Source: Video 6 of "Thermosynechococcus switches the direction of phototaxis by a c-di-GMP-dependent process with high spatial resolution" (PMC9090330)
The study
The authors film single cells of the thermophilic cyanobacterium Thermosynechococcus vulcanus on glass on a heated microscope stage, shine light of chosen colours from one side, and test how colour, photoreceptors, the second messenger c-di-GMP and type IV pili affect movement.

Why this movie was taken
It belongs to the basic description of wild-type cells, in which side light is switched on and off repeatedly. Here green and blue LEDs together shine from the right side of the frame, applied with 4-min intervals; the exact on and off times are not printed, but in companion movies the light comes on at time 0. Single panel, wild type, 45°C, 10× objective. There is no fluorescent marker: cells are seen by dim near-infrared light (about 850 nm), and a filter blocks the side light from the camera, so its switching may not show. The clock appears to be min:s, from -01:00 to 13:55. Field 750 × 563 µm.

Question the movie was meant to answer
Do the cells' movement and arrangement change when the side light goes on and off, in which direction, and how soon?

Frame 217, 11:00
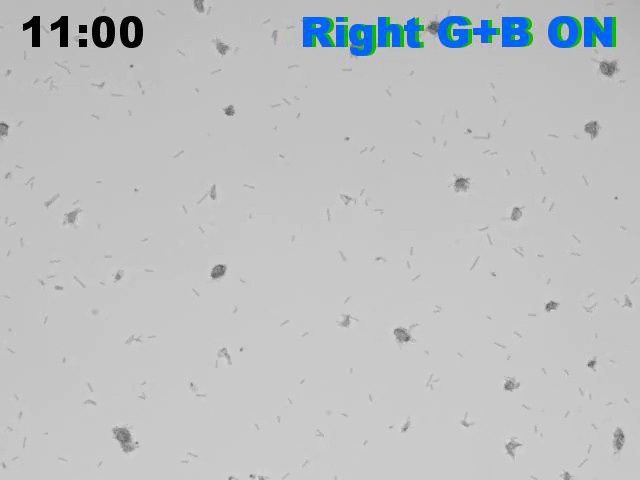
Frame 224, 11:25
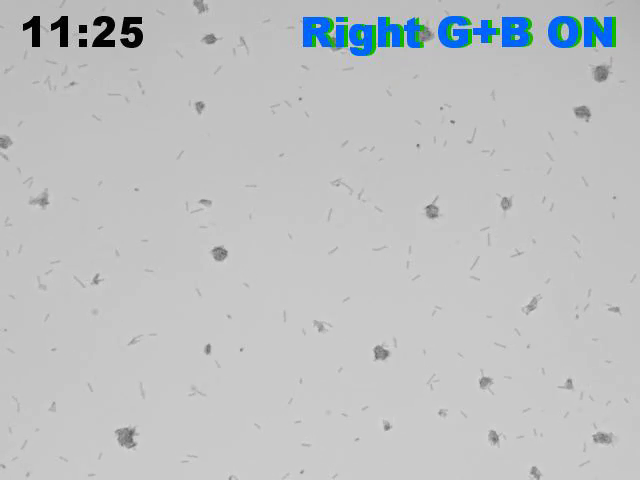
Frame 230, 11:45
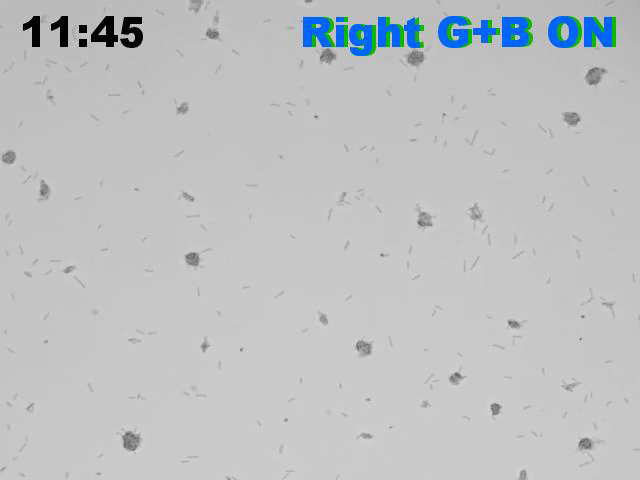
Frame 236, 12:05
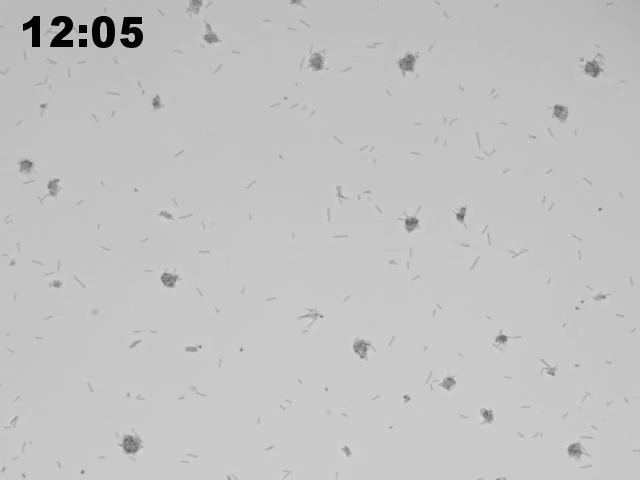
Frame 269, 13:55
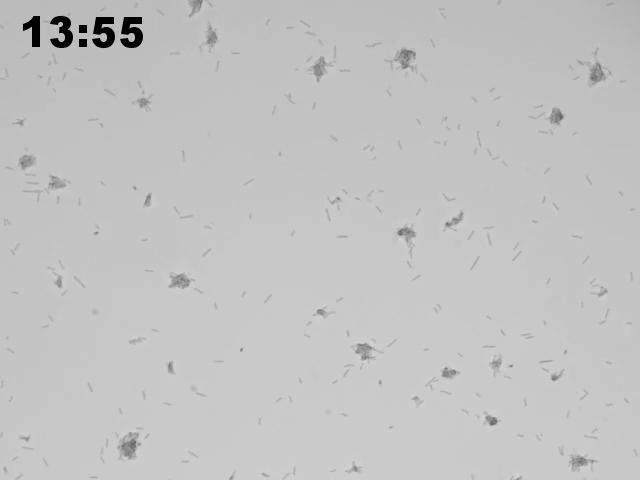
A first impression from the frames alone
Clumps relax into radial asters well after direction is lost, then partly re-tighten in darkness. Clumps are still fairly compact at 12:05 to 12:10, bristle with rods by 12:35, are widely splayed with mostly radial rods at 13:00, and several draw in again by 13:55. Retreat ends within about 15 s of switch-off, so cohesion changes more slowly than steering. A similar loosening follows the first switch-off (04:05 compact, 04:45 to 04:55 open). Inference: light sustains inward tension or adhesion; in darkness outward pulling on the glass transiently wins before a new balance forms. A fall in c-di-GMP is possible but unmeasured, and simple loss of adhesion does not predict the re-tightening.

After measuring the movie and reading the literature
Cell clumps loosen after the lamp goes off
When the side lamp is switched off, clumps of these light-sensing bacteria open up over about a minute, and in one movie they draw partly together again while still dark, but they do not become star-shaped and the cause is untested.

The cause is not tested here: no pili, forces, adhesion or c-di-GMP were measured. What can be seen is that microcolonies of Thermosynechococcus open after the lamp goes off. Of 55 clumps tracked through four switch-offs in three movies, 43 expanded within about a minute at nearly constant mass; under steady green plus blue only 7 of 25 did. Tracking lost many clumps, and the two switch-offs in the main movie are individually weak (p=0.07 and 0.055). The field-wide index falls 8-20% at six of six switch-offs, against at most 4.6% in 76 overlapping constant-light windows. That null omitted one stretch of Video 10 under green, which slid by a comparable amount, and in Video 5 the index mostly reflects single cells.

Re-tightening in darkness is real in the main movie only. In its second dark period 8 of 9 clumps reverse their change; in its first, radius has not fallen at +95-115 s, but 7 of 7 clumps followed from 340 s then shrink and the field index returns to its starting level. One enlarged clump shows the full sequence. Videos 7 and 10 do not re-tighten by radius (6/19 and 5/12), so over all events 28 of 55 is chance level.

'Radial asters' is not supported: radial order falls in four of four events, and random piles score in the same range.

Single cells slow after switch-off, clearly in four of five wild-type events, with a trough at 20-30 s and partial recovery in darkness; compactness bottoms later, at 45-75 s. I favour, at about 40%, a transient loss of pulling that slackens clumps. Against it: the few remaining singles hardly slow in the second dark period; the delta-sesB movie shows no clean pause yet its clumps open (10 of 12); Video 7 recovers speed without re-tightening; and clumps also open when blue alone is removed, with no pause. Weaker cohesion with continued crawling is a strong rival. Upright cells lying flat also contribute, since the index dips briefly at switch-on as well.

The source paper reports that wild-type clumps disperse within minutes while delta-sesB keeps aggregating; Figs 2, 3 and 6 do not plot compactness after switch-off. The unopened figure supplements do not, by caption, show this experiment. What remains new is modest: the size and timing of the loosening, its occurrence without SesB, and re-tightening in one movie. Next tests: labelled pili, and longer darkness after each colour.

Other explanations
1. Falling cohesion (c-di-GMP or polysaccharide) with continued crawling: about 28%. For: V7 green+blue -> green opens clumps within 20-80 s while cells speed up; V7 and V10 radius does not re-tighten. Against: V6 re-tightening in darkness; loosening without SesB.
2. Mostly geometry, upright or stacked cells lying flat: about 15% alone, a likely contributor. For: dark dots fall at all five wild-type switch-offs and also after switch-on, where the index dips within 4-15 s (V5 at 0 s: 24.8 -> 20.8), so dips of that index are not unique to switch-off. Against: switch-on under green+blue gives only a brief dip and then compaction; clump radius grows. In V6 240 s the dot minimum (+65 s) comes after the compactness trough (+55 s).
3. Outward pulling making radial asters: about 7%. Radial order falls in 4 of 4 events.
4. Focus, drift or compression artefact: under 3% (six of six switch-offs).
5. Ordinary fluctuation: under 3% for loosening; more open for per-clump re-tightening outside V6.

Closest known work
PMC9090330 (opened by keyword; nearest): same movies. It already reports wild-type dispersal within minutes. Left as new: the per-clump size and timing of loosening, its presence in delta-sesB, and V6's re-tightening in darkness.
PMC3763999 (opened, keyword passages): Synechocystis group phototaxis on self-laid trails; the passages returned do not describe loosening after light-off.
Abstract only, not opened: PMC8445170 (lactate-induced synchronized dispersal of meningococcal microcolonies, mediated partly by pilus retraction changes; same class, other cue and organism); PMC3691265 (gonococcal motility speed tracks proton motive force); PMC5871770 (c-di-GMP network of T. vulcanus aggregation); PMC5340875 (Synechocystis motility under complex light).

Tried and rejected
Stage jump or focus step: none. Radial order: no increase. V6's own lit-phase clump control failed (0 and 1 clumps kept at 540 and 590 s), so V4, a different movie, stands in. V10 lit control kept only 3 clumps (2/3 expand), uninformative. First strict tracking kept 4 of 13 clumps (4/4 expand, p=0.125), then relaxed in a check. A check timed out and a check crashed; both redone. The field index mixes single-cell tilt with clump opening. Not run, because calls ran out: lamp-side comparison, re-tightening null, V12 at higher magnification, opening further papers and figure supplements.

